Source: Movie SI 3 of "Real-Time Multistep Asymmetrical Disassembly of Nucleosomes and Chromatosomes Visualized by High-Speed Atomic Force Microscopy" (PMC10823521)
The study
The authors assemble nucleosomes from recombinant human histones on a 447 bp DNA carrying the synthetic 601 positioning sequence, with a 200 bp arm on one side and a 100 bp arm on the other. They place them on bare mica and scan them in buffer, to follow the histone core and the DNA together. No cells are present.

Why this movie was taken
It follows individual nucleosomes over time, with more than one particle in the field. Nothing is stained: colour is height, from dark blue (low) through green, yellow and red to white (high). The colour bar is numbered, presumably in nm, and may change between frames. In the paper's images the compact raised body is the nucleosome core particle and the thin strands are DNA arms, which can lift off the mica and vanish briefly. Single panel; scale bar 20 nm. The study scans at 1 or 2 frames per second; this movie's rate is not stated, no clock is visible, and many file frames are repeats.

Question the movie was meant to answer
How do the histone core and the DNA arms of individual nucleosomes behave over time, and do particles in the same field behave alike?

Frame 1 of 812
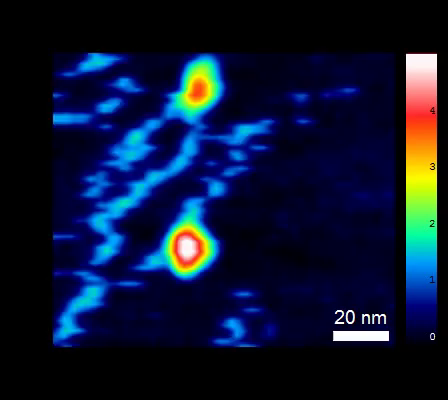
A nucleosome is about 147 bp of DNA wrapped roughly 1.7 times around an octamer of histones H2A, H2B, H3 and H4, held by contacts between basic protein and the DNA backbone. Those contacts are weakest near the entry and exit sites, where DNA can transiently peel away and expose sequence to other proteins. Here the 601 sequence favours one wrapping position, leaving arms of 200 and 100 bp, roughly 68 and 34 nm if fully extended. The movie asks whether cores stay wrapped, slide or lose histones while their arms move, and whether neighbours behave alike.

Two particles begin with compact cores on the mica, each with DNA leaving it. One core exceeds 4.5 nm and is nearly round; its neighbour peaks below 4 nm and is more elongated. The lower core could be partly unwrapped, short of histones or differently oriented; one frame cannot decide. From it run two strands, one traceable for about 65 nm, so probably the long arm. The taller core shows two short DNA roots, one leading into a broken track. These gaps suggest that weakly held DNA shifts or lifts between scan lines, while both cores stay attached. Further DNA fragments cannot yet be assigned to either particle.

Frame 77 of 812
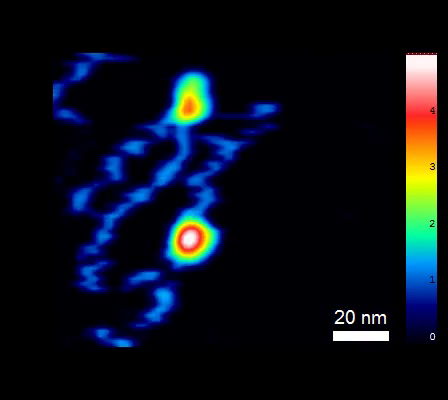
Both nucleosomes keep their DNA and stay compact while their arms explore the mica, which fits strong histone-DNA contacts in the core and weak DNA-surface contacts outside it. The taller particle moves most: its lower arm first runs toward its neighbour's long arm, linking up with fragments on that side that were unassigned before, then swings away and lies as a strand directly below the core. That strand is now broken beside the core and hooked, probably where DNA has lifted. Another fragment on the far side of the core shows up again and again beside the attached arm, so it probably belongs to another molecule.

The shorter core's long strand traces close to the expected 68 nm, but its short one repeatedly reaches about 44-47 nm, roughly 10 nm (30 bp) more than 100 bp allows. That favours a core already open at the short-arm end. In other work, losing one H2A-H2B dimer (a hexasome) frees 30-40 bp on one side (PMC6582347), so a missing dimer would explain both the low height and the long arm, though an intact but partly unwrapped octamer is not excluded.

The cores also end about 8 nm closer, mostly early on. Whole particles probably shifted on the mica, though scan drift could contribute; nothing points to sliding along the DNA. The slightly thinner look of everything now, background included, is probably a levelling change.

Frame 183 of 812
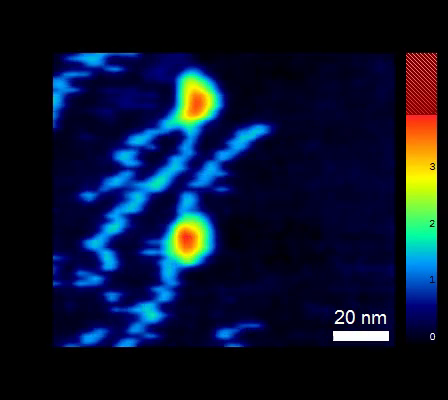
The taller nucleosome keeps both DNA arms but loses about 1 nm of height in one scan. Its core stays above about 4.5 nm for nearly the whole interval, then ends near 3.9 nm with a more even oval outline. One scan earlier, the side facing the upper arm has already sunk to a shelf about 2 nm high while the centre is still full height, so the core probably begins to open where that DNA enters. Its neighbour stays near 3.7-3.9 nm and the DNA does not become lower, so a shared height-scale change is unlikely. Loss of an H2A-H2B dimer or outer DNA peeling away fits best. A tilted core lying down should spread, but this one's footprint shrinks along with its height. A brief change in tip contact remains possible until the lower state persists. The arms do not settle it: one is gapped and the other leaves the field, so a modest gain in free DNA could be missed. The new height matches the neighbour's, so the two may now share a similar composition.

The taller core's lower arm is attached again. The other arm repeatedly breaks and re-forms, probably by lifting from the mica. The shorter particle's arms also shift while its core stays elongated. Core spacing jumps by up to 9 nm between scans, which scan drift could produce, with no steady approach. So far, only one core has changed.

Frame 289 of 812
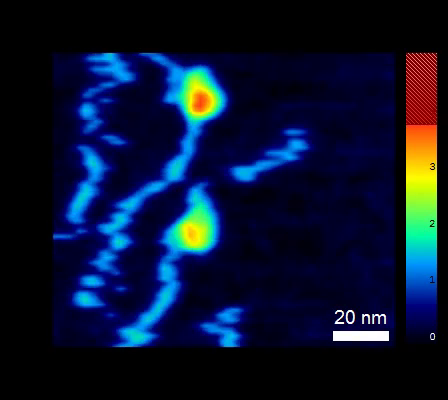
The formerly taller nucleosome is losing compactness in steps, while its neighbour is not. Its core holds near 3.8-4.1 nm for ten scans, so the earlier drop was not a momentary lapse in tip contact. Just before the second drop its lower arm swings out sideways and back. The core then falls within one scan to about 3.0 nm, rebounds once to 3.4 nm and settles at 2.9-3.2 nm, now lower than its neighbour, which remains near 3.7-3.8 nm. Its footprint shrinks again with its height, which favours loss of material or DNA from the core over simple tilting. Two separate drops are what stepwise loss of the two H2A-H2B dimers would give, with DNA opening at an entry/exit site as a possible trigger or consequence. No released protein is visible, but a dimer could leave unseen. Scanning force could contribute.

At the end the core becomes a teardrop, with a shoulder about 2 nm high tapering into one arm, as if outer DNA were opening there. Both of its arms appear to exceed the 34 nm expected for the short arm, hinting at extra free DNA, but gaps and the field edge prevent a firm count.

The neighbour's short arm probably flips late to the core's opposite side while its long arm stays put, so arms can swing widely without the core losing height.

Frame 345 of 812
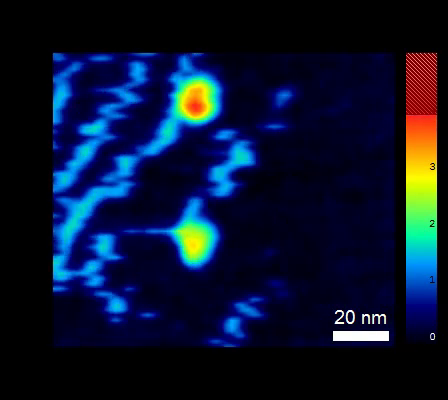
The lower, altered nucleosome is probably opening further where DNA enters and leaves. Its teardrop shape first rounds up again, so that shoulder was reversible, perhaps outer DNA rewrapping. Late in the interval its downward arm vanishes and a strand appears from the side nearer the other arm, while the core narrows toward the opposite end and sits near 3.0 nm. Because the other arm's exit barely moves, simple rotation fits poorly. Peeling about a quarter turn (roughly 20 bp) would shift the exit this way and free some 7 nm of DNA. The same arm lifting and landing elsewhere remains possible, and the faint link shows it is still mobile.

The isolated fragment between the particles now joins this core's upper arm, tracing roughly 80 nm across gaps. That suggests the 200 bp arm, possibly with extra free DNA.

The neighbour stays near 3.7-3.9 nm while its long arm swings away. A brief shoulder where a second strand meets it disappears, so this is probably DNA contact, not lasting opening.

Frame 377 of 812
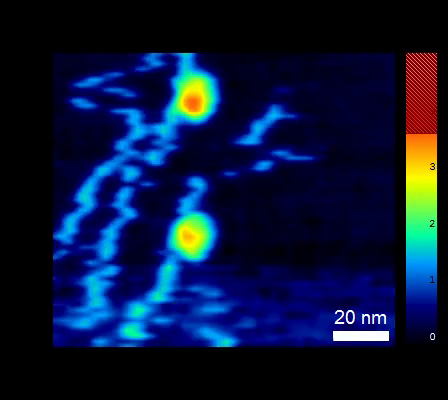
The altered nucleosome is switching between two shapes rather than unravelling steadily. Its teardrop core rounds up as the lower arm's exit returns to the core's lower side. It then narrows again with the arm leaving sideways, and finally stays rounded with the arm pointing down. Shape and exit moving together suggest that outer DNA peels off and rewraps at one end, although a mobile arm merely landing against different sides of the core could mimic this. My earlier reading of progressive opening was therefore too strong.

The core peaks near 2.8-2.9 nm as a teardrop and at 2.9-3.3 nm when round, well short of its original 4.5 nm or more. Whatever lowered it, perhaps dimer loss or lasting partial unwrapping, has not been undone. While leaving sideways, the lower arm traces roughly 40-50 nm, hinting at extra free DNA, but nearby strands make that uncertain.

The neighbour stays compact while its DNA shifts and touches or crosses other strands. Its slight dip at the end coincides with an uneven background, so core loosening cannot be inferred.

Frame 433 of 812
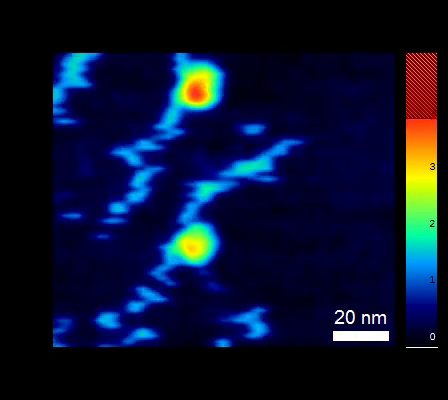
The altered nucleosome still fluctuates around a lowered state, neither unravelling nor recovering. Midway, its core becomes notched, with a lobe facing the upper arm; it then rounds up, elongates and ends compact at about 3.0-3.1 nm. This probably reflects reversible loosening of outer DNA, though DNA lying against the core could also make a lobe. Its lower arm loses contact with the core in the images, then reconnects, so the protein-DNA hold probably survives while the arm lifts. The upper arm finally traces continuously for over 50 nm, too long for 100 bp alone, which supports its being the 200 bp arm.

The neighbour returns to about 3.8-3.9 nm, so its earlier dip was not lasting loosening. Its lower arm keeps more than 50 nm traceable after the parallel strand beside it swings away. That strand was too long for its remaining 34 nm arm, so it probably belongs to another molecule.

The cores separate by about 7 nm, through sliding on mica or scan drift, with no sign of attraction.

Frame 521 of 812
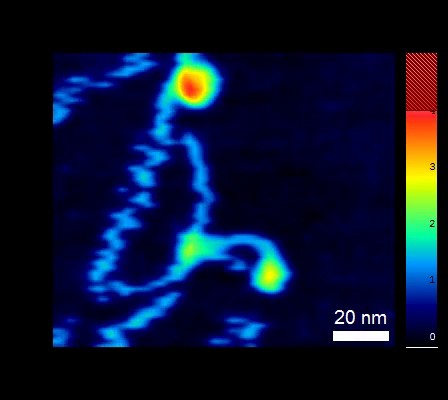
The altered nucleosome comes apart, so its lowered state now looks like a vulnerable intermediate. Its core stays a single body near 3 nm, then within one scan becomes an irregular, branched mass up to 3.3 nm high, and in the next scan two lobes about 18 nm apart around a central hole. The rupture is sudden but the opening that follows is progressive: the lobes move apart over about six scans, to a roughly 2.3 nm lobe at the arm junction and a 2.8 nm lobe 30 nm away. On the way a smaller third raised spot sits briefly where the upper arm leaves. DNA-height material arcs between the lobes, with a fainter partial strand beneath. Probably the histone core has split and the wrapped DNA is paid out into a loop, with some histones at its far end and others where the arms meet. H2A-H2B separating from H3-H4, or two half-octamers, would fit; height cannot identify them, and crossed DNA could form part of the nearer lobe. A second particle landing from solution is less likely, since the original core shrinks as the lobes appear. Scanning force may have helped.

The neighbour's arm briefly touches this particle's upper arm well before the split, then parts from it; a faint bridge between them is back once the loop is open. The neighbour's core stays compact near 3.8-4 nm.

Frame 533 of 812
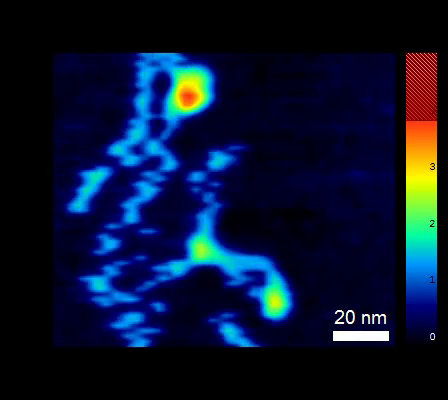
The histone core stays split, and both pieces keep their grip on DNA. The lobe at the arm junction remains near 2.3-2.4 nm and the far lobe near 2.6-2.8 nm, 30-33 nm apart, while the far lobe swings round toward the lower arm. Constant spacing during movement suggests a DNA tether carrying bound protein rather than fragments drifting apart. The open arc first narrows to a small hole, then becomes one band with a frayed edge, probably as the loop's two strands come together or one lifts.

DNA running out and back needs over 60 nm, more than the 50 nm originally wrapped, so a true loop must include some arm DNA, held by histones or crossing at the junction.

The faint bridge between the upper arm and the neighbour's arm is kept at first; it is now gone and the upper arm is broken up. The neighbour's core stays near 3.7-3.9 nm; its new shoulder could be DNA contact, as another strand now runs beside it.

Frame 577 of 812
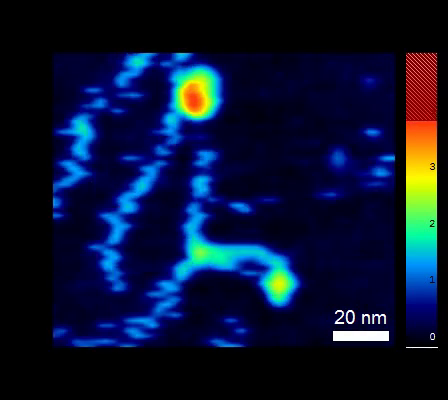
The split histone core stays split, and its two pieces remain tethered by a DNA loop that flexes without rewrapping. The lobes keep their heights (about 2.2-2.5 and 2.5-2.8 nm) and stay about 30 nm apart. Two strands repeatedly separate between them: first as a small opening beside the far lobe, then as nearly parallel tracks, then again as an opening with a faint lower strand. That strengthens the loop reading. The thicker part nearest the junction is probably both strands lying together, though histones along the DNA could look similar.

With about 36 nm of upper arm and 30-50 nm of lower arm traceable, a 60 nm loop accounts for most of the 152 nm molecule, leaving little DNA to be wrapped, although the gaps make this tentative.

The neighbour stays compact at 3.7-4 nm. Its shoulder disappears as the adjacent strand swings away late, supporting DNA contact, and its long arm still traces close to 68 nm. So only one nucleosome has disassembled.

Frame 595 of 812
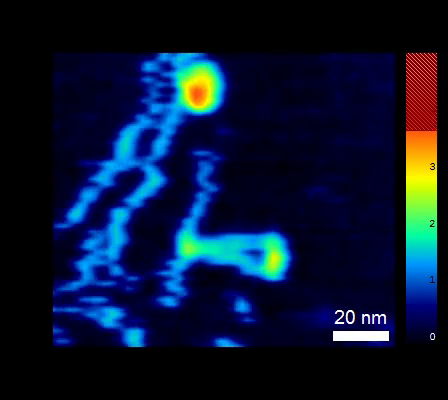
The split histone core stays split, but its DNA tether is now clear enough to favour histones sitting at the tip of a loop. The lower strand is at first broken beside the far lobe; it then becomes continuous, enclosing a hole, and finally two fairly straight strands meet opposite ends of the lobe, which has stretched into a bar about 17 nm long across the loop. DNA probably bends around or along this histone piece, though height alone cannot say which histones remain. The far lobe also swings back, away from the lower arm, while staying about 31 nm from the junction lobe, so the tether flexes both ways without shortening or rewrapping.

The neighbour stays compact at about 3.6-4 nm even as the adjacent strand returns, probably from another molecule. It merges with the long arm near the core, partly separates, and ends touching it farther along. DNA-DNA contact alone therefore does not visibly open this nucleosome.

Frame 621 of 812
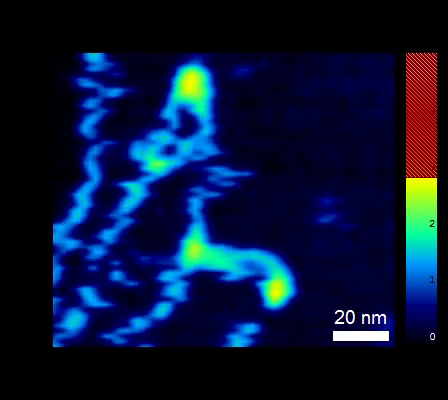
The neighbour nucleosome now comes apart too, so my statement that only one disassembles no longer holds. Its core stays near 3.9 nm, drops within one scan to about 2.9 nm while still compact, then opens a shoulder about 2 nm high with a central dip. It ends as a 2.8 nm lobe joined by two strands around a hole to a smaller ring with a roughly 2.2 nm spot, about 31 nm away. Probably the histone core loses H2A-H2B or loosens its outer DNA, then splits, opening wrapped DNA into loops with histones still attached; crossing DNA could also make the small ring or its high spot.

The heights follow the first particle's lower half: from a level near 3.9 nm, where the first rested for only ten scans but this one sat from the start, to a compact level near 3 nm, then opening. The first stayed at that last compact level for nearly forty scans, this one for about two. The adjacent strand touched its DNA beforehand and finally separates, but contact had long been harmless; tip force could contribute to both splits.

The first particle's far lobe swings toward its lower arm, still 31-33 nm from the junction, while its loop closes into one band and then partly reopens, without rewrapping.

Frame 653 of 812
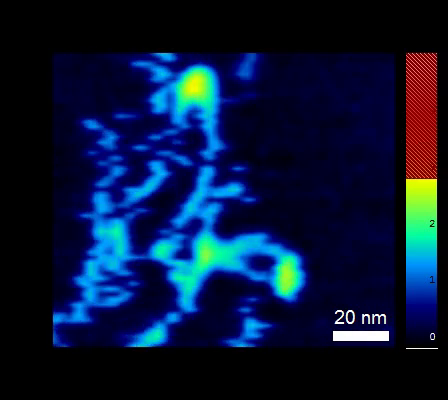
The neighbour's remaining histones now sit on DNA that is mostly unwrapped. Within one scan step the small ring and its 2.2 nm spot disappear, leaving one lobe at about 2.7-2.8 nm with two separate strands diverging from it. That makes DNA folded over itself a better explanation for the ring than a second histone piece, so my inference that the octamer had split is weaker, though histones could have left unseen. At that point the strands trace roughly 60 and 80 nm across gaps, close to the whole 152 nm molecule, but the longer path may borrow from the adjacent DNA. Little DNA then need remain wrapped; it may simply bend around the retained histones.

The freed strands stay mobile, touch the adjacent DNA, and end with one running beside the first particle's upper arm and junction. No rewrapping follows.

The first particle keeps both lobes, 30-33 nm apart. Its loop narrows, breaks beside the far lobe and finally reopens around a clear hole as that lobe swings away from the lower arm. The two particles therefore open differently: a closed tethered loop in one, spread strands in the other.

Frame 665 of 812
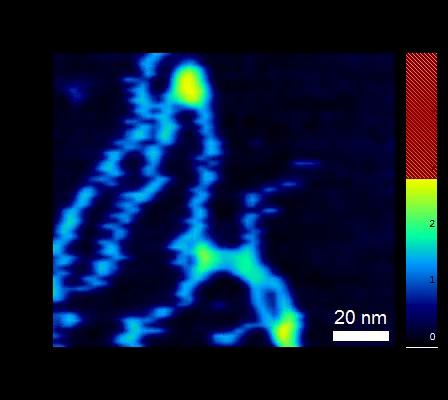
The opened first particle's tether suddenly rearranges, and its spacing is no longer fixed. Its loop first narrows and partly reopens with the far lobe still 30 nm from the junction lobe. In the last scan that lobe swings toward the lower arm to about 39 nm away, partly leaving the field, while a strand now rises from the bridge about 14 nm out from the junction lobe. This branch point lies roughly 28 nm from the far lobe, so the loop itself may be unchanged but its neck displaced, perhaps because the upper arm came away from the junction. Alternatively, arm DNA has been drawn into the loop, or foreign DNA has touched the bridge.

One of the neighbour's strands now traces about 50 nm from its core to that same junction, so crossing DNA probably contributes to the 2.2 nm junction lobe; my reading of it as histones is weaker.

The neighbour's retained histones hold at about 2.6-2.8 nm with two spread strands. Neither particle rewraps.

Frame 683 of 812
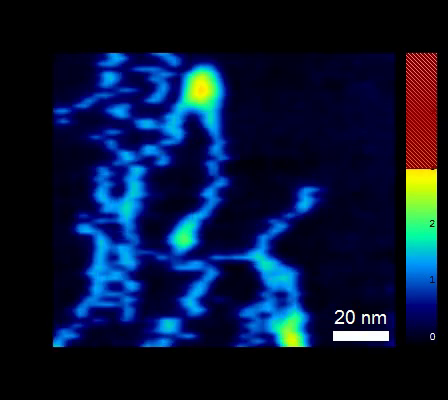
The opened nucleosomes appear to have exchanged material: the 2.2 nm lobe where the first particle's arms met probably leaves on the neighbour's DNA. It first swells to about 2.8 nm and stretches along the neighbour's strand. The first particle's DNA then separates from it, leaving a roughly 2.1-2.2 nm lobe on that strand, 49-54 nm from the neighbour's core. Because the lobe survives away from the crossing, histones are again likelier than crossed DNA, contrary to my last note. Basic histones can grip any nearby DNA, so exposed partial cores could be handed between molecules. However, the lobe may have belonged to the neighbour all along, or be folded DNA; a faint late link suggests contact is not fully lost.

The first particle's far lobe, partly beyond the field edge, stays near 2.7 nm where visible and about 30 nm from the branch point, while the former bridge briefly runs into the lower arm. This supports a loop whose neck lies at the branch, not at the departed lobe. The neighbour's core holds near 2.8-3 nm, and neither particle rewraps.

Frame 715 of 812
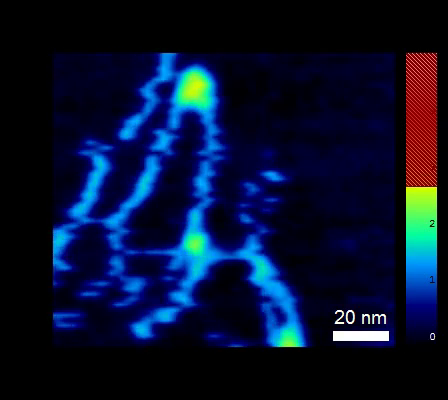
The 2.2 nm lobe's departure from the first particle is reversible, so the "exchange" in my last note looks more like a shared attachment. At first the lobe sits clear of the first particle's DNA, apart from a faint link, and a short DNA tail of its own strand runs past it. That fits histones bound along the neighbour's DNA, not crossed strands, though folded DNA remains possible. The molecules then meet again: lobe and branch point merge briefly into a broad patch about 2 nm high. This resolves into a roughly 2.2 nm lobe where the neighbour's strand meets the first particle's lower arm. Probably basic histones hold one DNA and repeatedly catch the other. Once distinct, the lobe lies 47-60 nm from the neighbour's core; strand flexing and scan drift could produce that spread, so sliding is not shown.

The first particle's loop keeps its far lobe 31-34 nm from the branch where the field edge allows it to be seen. The neighbour's core ends near 2.6-2.7 nm, down from 3.0 but within its recent range, so further histone loss is unproven. Neither particle rewraps.

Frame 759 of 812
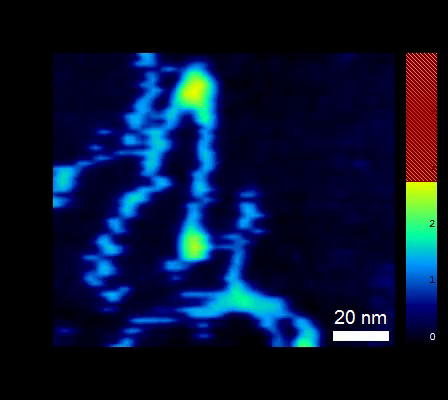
The shared attachment loosens again, and the lobe ends up on the neighbour's DNA. It rises from about 2.2 to 2.7 nm while joined to the first particle's bridge, then falls back to about 2.5 nm as it partly separates and hangs on through thinner links, as expected if a second DNA lies on or beside bound protein. Finally the bridge swings about 15-20 nm away, leaving the lobe on its strand with a short DNA tail and one faint link to the first particle's upper arm. The lobe stays 53-62 nm from the neighbour's core. This supports histones bound near that strand's end and catching other DNA reversibly, although folded DNA could look similar.

The first particle's two arms and its loop still meet at one branch point, now about 1.7-1.8 nm high, so this neck holds without the lobe. Crossed DNA is enough to explain that height. The far lobe, partly outside the field, remains roughly 30 nm away, with the loop's strands mostly together and a small opening beside it.

The neighbour's core holds near 2.7-2.9 nm, which weakens the idea of further histone loss. Neither particle rewraps.

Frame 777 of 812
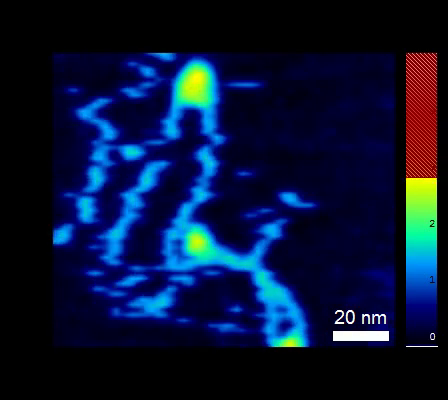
The small histone-like lobe is caught by the first particle's DNA again and may now be passing onto it. The bridge swings back within one scan step and joins the lobe, which rises from about 2.5 to 2.7-2.8 nm, as expected if a second DNA lies on or beside bound protein. At the end, the neighbour's strand bends around one side of the lobe, with a small gap between them, while the lobe runs smoothly into the bridge about 22 nm from the branch point. Histones could change partners this way, by gripping a second DNA before releasing the first. However, the strand still touches the bridge below the lobe, so this may be a shared attachment with looped DNA, and my earlier idea that the lobe belongs to the neighbour's strand is less secure.

The first particle's far lobe stays about 31 nm from the branch. The neighbour's core briefly reaches about 3.1 nm, then returns to 2.8 nm, and a small ring below it opens as its strands separate, so this is not rewrapping.

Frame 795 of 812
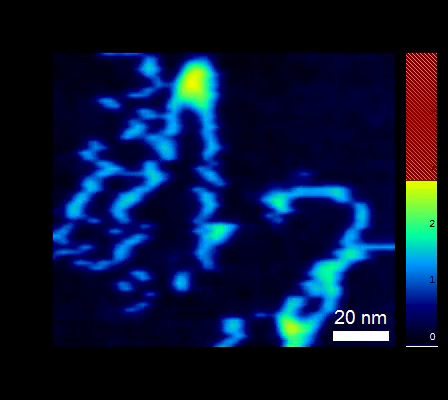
The two opened nucleosomes let go of each other, and most of the small lobe stays with the neighbour's DNA. The lobe's link to the first particle first thins, then re-forms as a smooth bridge about 30 nm long, and is gone in the last scan. The lobe remains on the neighbour's strand about 54 nm from its core, with a short DNA tail, so my idea that it was passing to the first particle is weakened.

It has shrunk from about 2.7 to 1.8-1.9 nm. Losing the second DNA could explain this, but some histones may also have left. The first particle's freed arm, traceable for nearly 50 nm, curls back and ends in a spot about 1.7 nm high, which could be carried-off histones or simply folded DNA.

The first particle's loop still holds its 2.6-2.7 nm far lobe, with a hole beside it, so separation did not undo the tether. The neighbour's core stays near 2.7-2.8 nm with two spread strands. Neither particle rewraps.

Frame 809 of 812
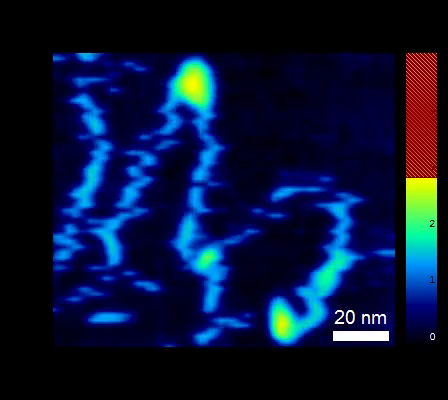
The small lobe on the neighbour's strand recovers its height without touching the first particle's DNA, so probable histone loss in my last note now looks unlikely. It rises from about 1.8-1.9 to 2.6-2.7 nm and becomes a compact bead at the strand's end, its DNA tail hidden. It then falls to about 2.1-2.2 nm as a tail nearly 20 nm long reappears. Probably retained histones briefly gather that tail around them, then release it, though DNA folding by itself could look similar. The lobe lies 62-65 nm from the core, up from about 53; the strand is straighter, so sliding need not be involved.

While the bead is compact, the end of the first particle's freed arm, still about 1.6 nm high, reaches the side of the neighbour's strand some 30 nm from the lobe. That spot then vanishes, perhaps because folded DNA opens or bound protein leaves, and a thin, broken link reaches from the lobe toward the arm. The separation may again be temporary. The first particle's far lobe persists near 2.7 nm, but one loop strand is now interrupted beside it, probably lifted, as before. The neighbour's core holds near 2.7-2.8 nm. Both nucleosomes end open, still holding probable histones, without rewrapping.

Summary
Each nucleosome wraps about 147 bp of DNA around a histone octamer. Many weak contacts hold it, so outer DNA can loosen and histones may leave in steps. Times are frame numbers because the scan rate is unstated; the 812 frames hold 131 scans.

Both particles began compact with mobile arms, but not in the same state. The first core stood above 4.5 nm until frame 177. The neighbour stood near 3.8 nm with a short arm of 44-47 nm, about 10 nm too long, as if one side were already open. The first core fell within one scan to 3.9 nm at frame 183, and again to about 3.0 nm at 245, its footprint shrinking each time. It alternated between round and teardrop shapes there, suggesting reversible peeling of outer DNA. At 483 it ruptured, and over about six scans two lobes moved 30 nm apart, later clearly joined by a DNA loop (595).

The neighbour stayed near 3.6-4 nm until 603, then dropped to 2.9 nm by 609 and opened by 621, leaving a 2.7-2.8 nm remnant with two spread strands. From 665 to 809 the opened molecules repeatedly touched and separated around a small lobe, probably histones. Neither rewrapped.

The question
The movie answers the question partly. Arms swing, break and reconnect throughout, even while cores stay compact, so arm motion alone does not signal opening. The cores share height levels: the first steps through more than 4.5, 3.9 and 3.0 nm, and the neighbour starts at the middle level and falls to the lowest before opening. In the study's companion recordings, an intact nucleosome falls from about 5 to 3.7 and then 2.7 nm, a particle that is probably a purified hexasome starts near 3.7-3.8 nm and falls to 2.7, and a probable tetrasome sits near 2.4 nm. The levels here therefore fit stepwise loss of H2A-H2B dimers, with the neighbour probably already a hexasome. Partial unwrapping could lower a core too, and height alone cannot name the histones.

The particles differ in timing and form. The first spends ten scans at the middle level and nearly forty at the low one, then opens into a tethered loop. The neighbour sits at the middle level for almost a hundred scans, passes the low one in about two, and spreads two strands. Sliding along DNA was not demonstrated. Two particles cannot establish a general pathway, and tip force may contribute.

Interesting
1. The lowered first core switches shape together with its arm's exit (289-433). This could be outer DNA peeling and rewrapping on a core that has already lost dimers. Confidence is moderate. Assembled hexasomes and FRET-labelled entry/exit DNA, scanned at several forces, would test this.

2. The first particle's far lobe stays about 30 nm from the loop's neck while the loop flexes (515-809). Histones may hold the loop's tip, with crossed DNA or a displaced dimer at its neck. The probable hexasome recording opens into a similar loop with a second lobe near its neck, which supports the architecture. Confidence is moderate for the loop, low for its composition. Crosslinked octamers and labelled H2A-H2B could distinguish these.

3. A small lobe is shared between the two molecules and mostly stays on the neighbour's strand (671-809). It is often taller when a second DNA is attached. Exposed histones could bridge DNAs and perhaps transfer between them, but transfer was not shown. Confidence is moderate for bridging, low for the lobe's identity, since folded DNA remains possible. Differently labelled histones and DNAs, with naked-DNA, salt and histone-chaperone controls, would test it.

